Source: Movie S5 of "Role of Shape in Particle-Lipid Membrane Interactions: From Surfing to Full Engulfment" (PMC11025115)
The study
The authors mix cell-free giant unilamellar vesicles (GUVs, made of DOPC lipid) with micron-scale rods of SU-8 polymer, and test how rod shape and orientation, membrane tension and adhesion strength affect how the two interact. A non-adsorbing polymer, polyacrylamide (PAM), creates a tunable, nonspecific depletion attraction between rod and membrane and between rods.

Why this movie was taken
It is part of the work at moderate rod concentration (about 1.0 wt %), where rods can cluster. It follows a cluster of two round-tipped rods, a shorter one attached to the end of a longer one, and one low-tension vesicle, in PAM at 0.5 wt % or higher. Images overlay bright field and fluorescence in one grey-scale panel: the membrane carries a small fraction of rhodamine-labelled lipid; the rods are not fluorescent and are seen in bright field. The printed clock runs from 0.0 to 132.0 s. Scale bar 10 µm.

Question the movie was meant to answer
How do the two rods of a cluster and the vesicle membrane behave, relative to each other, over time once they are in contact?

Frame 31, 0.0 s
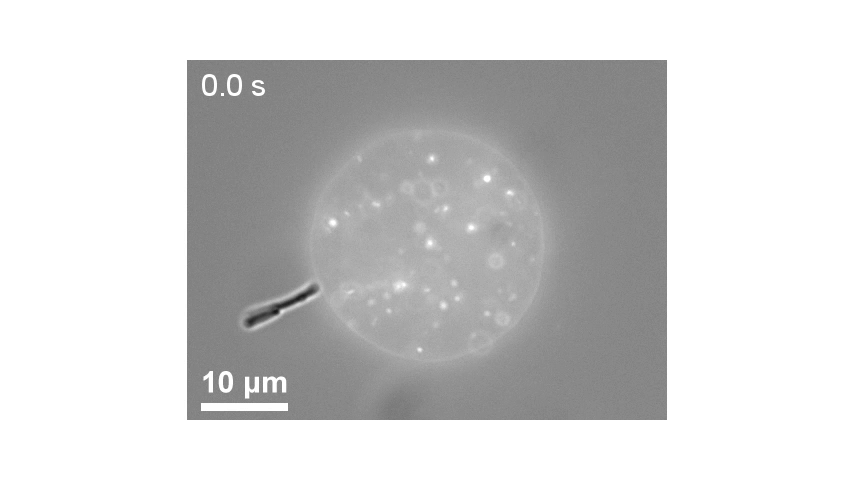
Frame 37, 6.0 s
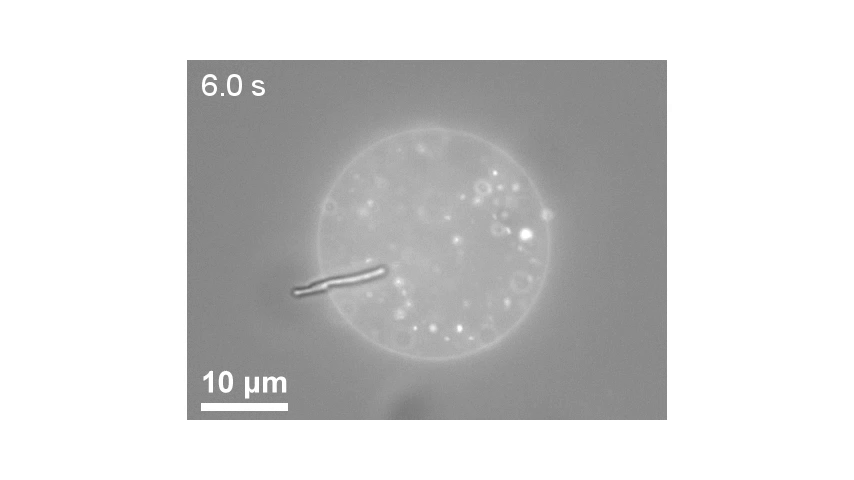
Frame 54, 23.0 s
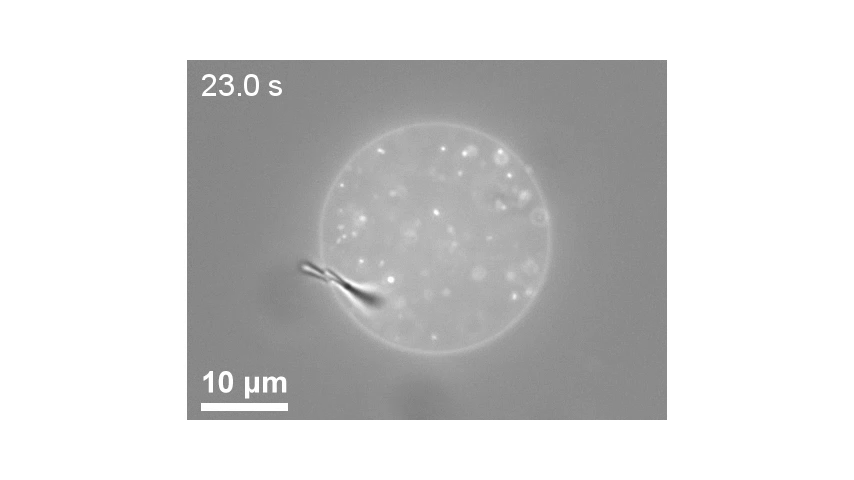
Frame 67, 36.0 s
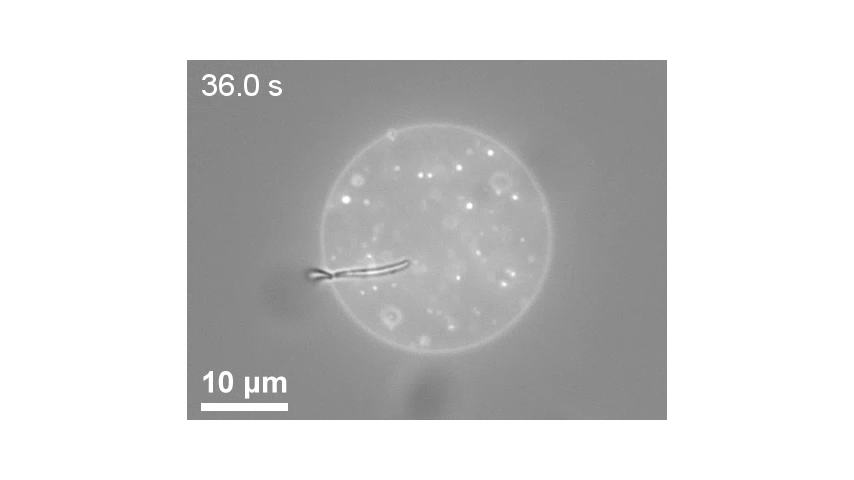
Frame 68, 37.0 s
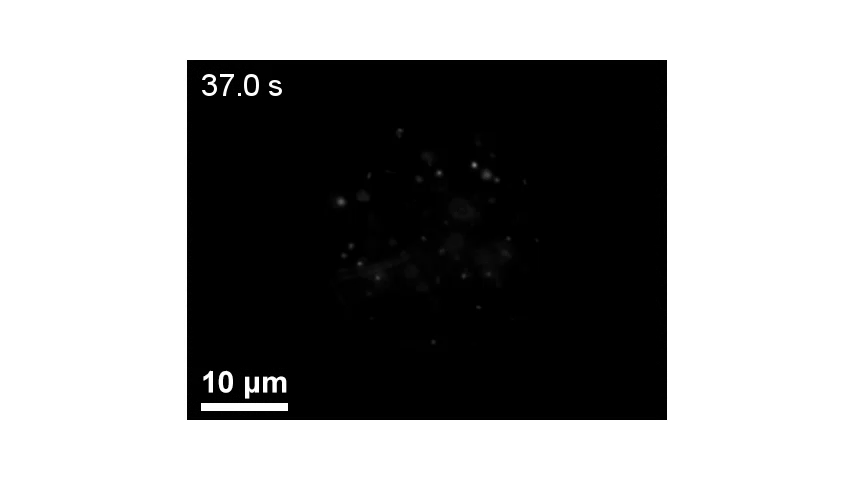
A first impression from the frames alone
Membrane uptake shears a side-by-side rod pair into an end-to-end chain without separating it. Seen: overlap between the rods falls from about 4.3 to 2 µm in the second of entry, then to about 1 µm by 16 s, and the rods stay joined. By 126 s the span nearly equals the sum of the rod lengths. Established: depletion energy scales with shared contact area, so losing the flank contact is costly unless another contact replaces it. Inference: the advancing membrane competes with the partner rod for the same flank and peels the pair apart lengthwise, and lubricated sliding keeps the ends together.

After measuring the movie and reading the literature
Vesicle uptake slides paired rods end to end
In the one pair filmed, as a vesicle swallowed the longer of two rods lying side by side, the shorter one stayed at the membrane and the long one slid past it, leaving the two end to end; the authors already describe the short rod sliding off and the tip-to-tip end state.

A membrane that sticks to rods can swallow them, and the same polymer also makes rods stick flank to flank. This movie shows one pair in which the two attractions meet. The tests that would settle the cause could not be run: there is no pair without a vesicle, no frame inside the fast step, and no clear view of membrane on the rods.

The sliding is real in that one pair. Before entry the short rod lies along the rear of the longer one over its whole length: 3.9-4.1 µm of overlap with no trend. One frame later the long rod is mostly inside and the overlap is about 2 µm. By 11 s it is about 1 µm, and it stays there to 21 s, in a second set of frames too. An independent measure of the pair's length rises from 9.1-9.3 to about 11.5-11.9 µm, confirming the fast step; it shows the slower decline only weakly. The long rod keeps its length, so tilt is not the cause. After about 49 s the rods form a V, with a node or small gap between their ends at the membrane, so continued rod-rod contact is not shown then.

The short rod's front begins 4.4 µm outside the vesicle outline, is next seen 0.3 µm inside, and stays within 0.8 µm of the outline in every frame measured to 18 s, while the long rod's rear draws up to it. It was carried in and then held at the membrane. The proposed refuter, overlap shrinking before the membrane arrives, is neither seen nor excluded: Fig. 2c shows low-tension entry in under half a second.

Holding at the membrane is the likeliest cause, but peeling of the flank by the wrapping front is untested. At the paper's adhesive strength for 0.5 wt%, wrapping beats rod-rod sliding only about 1.6-fold once bending is paid, not the 6-fold that adhesion alone suggests. Drag during the fast step is of comparable size and is not excluded.

Repetition is untested: the five other movies opened show single rods, and Figures 3b and S7 show end states only.

The authors report the core: the longer rod was engulfed 'while the shorter rod slid off and remained on the vesicle surface', and tip-to-tip pairs are frequent. The nearest outside paper opened, on macrophages, pulls bead pairs apart when one bead is held (PMC11596049). What remains is the overlap course and where the short rod stops, for one pair. The movie clock and figure labels disagree, so speeds should not be quoted.

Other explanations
1. Viscous drag on the short rod during fast entry (about 20%). For: half the overlap is lost inside one sampling interval; estimated drag (0.03-2.8 pN for assumed viscosities and speeds) overlaps the rod-rod force. Against: the short rod was carried about 5 µm and stopped with its front at the outline; by-eye overlap went on falling about 5 s after fast motion, though the span only weakly shows this.

2. Short rod is held by its own side adhesion to the membrane (the authors' side-wrapped state). A version of the best explanation, not excluded; the later V pose fits it.

3. Tilt or defocus (under 3%). Against: rods in focus across the step, long-rod length conserved.

4. Spontaneous sliding (about 5%). Against: no trend in the pre-entry frames, 2 µm lost at entry. The needed control, a pair with no vesicle, is not available.

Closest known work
PMC11025115 (opened; source): the same event, 'slid off', and the tip-to-tip end state. Left over: the measured overlap course and the position of the short rod's front at the outline, for one pair.

PMC11596049 (opened at matched passages), nearest outside paper: macrophages separate a two-bead cluster when the uncoated bead is held by a capillary, and engulf both otherwise. Same: uptake of one member loads the bond between members. Differs: living cells, spheres, full separation, no sliding.

Search hits not opened: PMC9933614, PMC10214445, PMC7597238. No hit's title or opening described a depletion-bound pair slid apart by wrapping; not an exhaustive search.

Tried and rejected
Automatic width profiles were disrupted by vesicle inclusions and focus changes, so step positions are by eye. The circle fit failed in frame 31. Frames 128-136 are too dim and compressed to show membrane on the rods; only frame 68 shows a line. Fig. 3a times could not be reconciled with the clock. The 6-fold force advantage was withdrawn once bending and the paper's adhesion value were included. Literature searches on sliding filaments and depletion-bound rods gave no match.

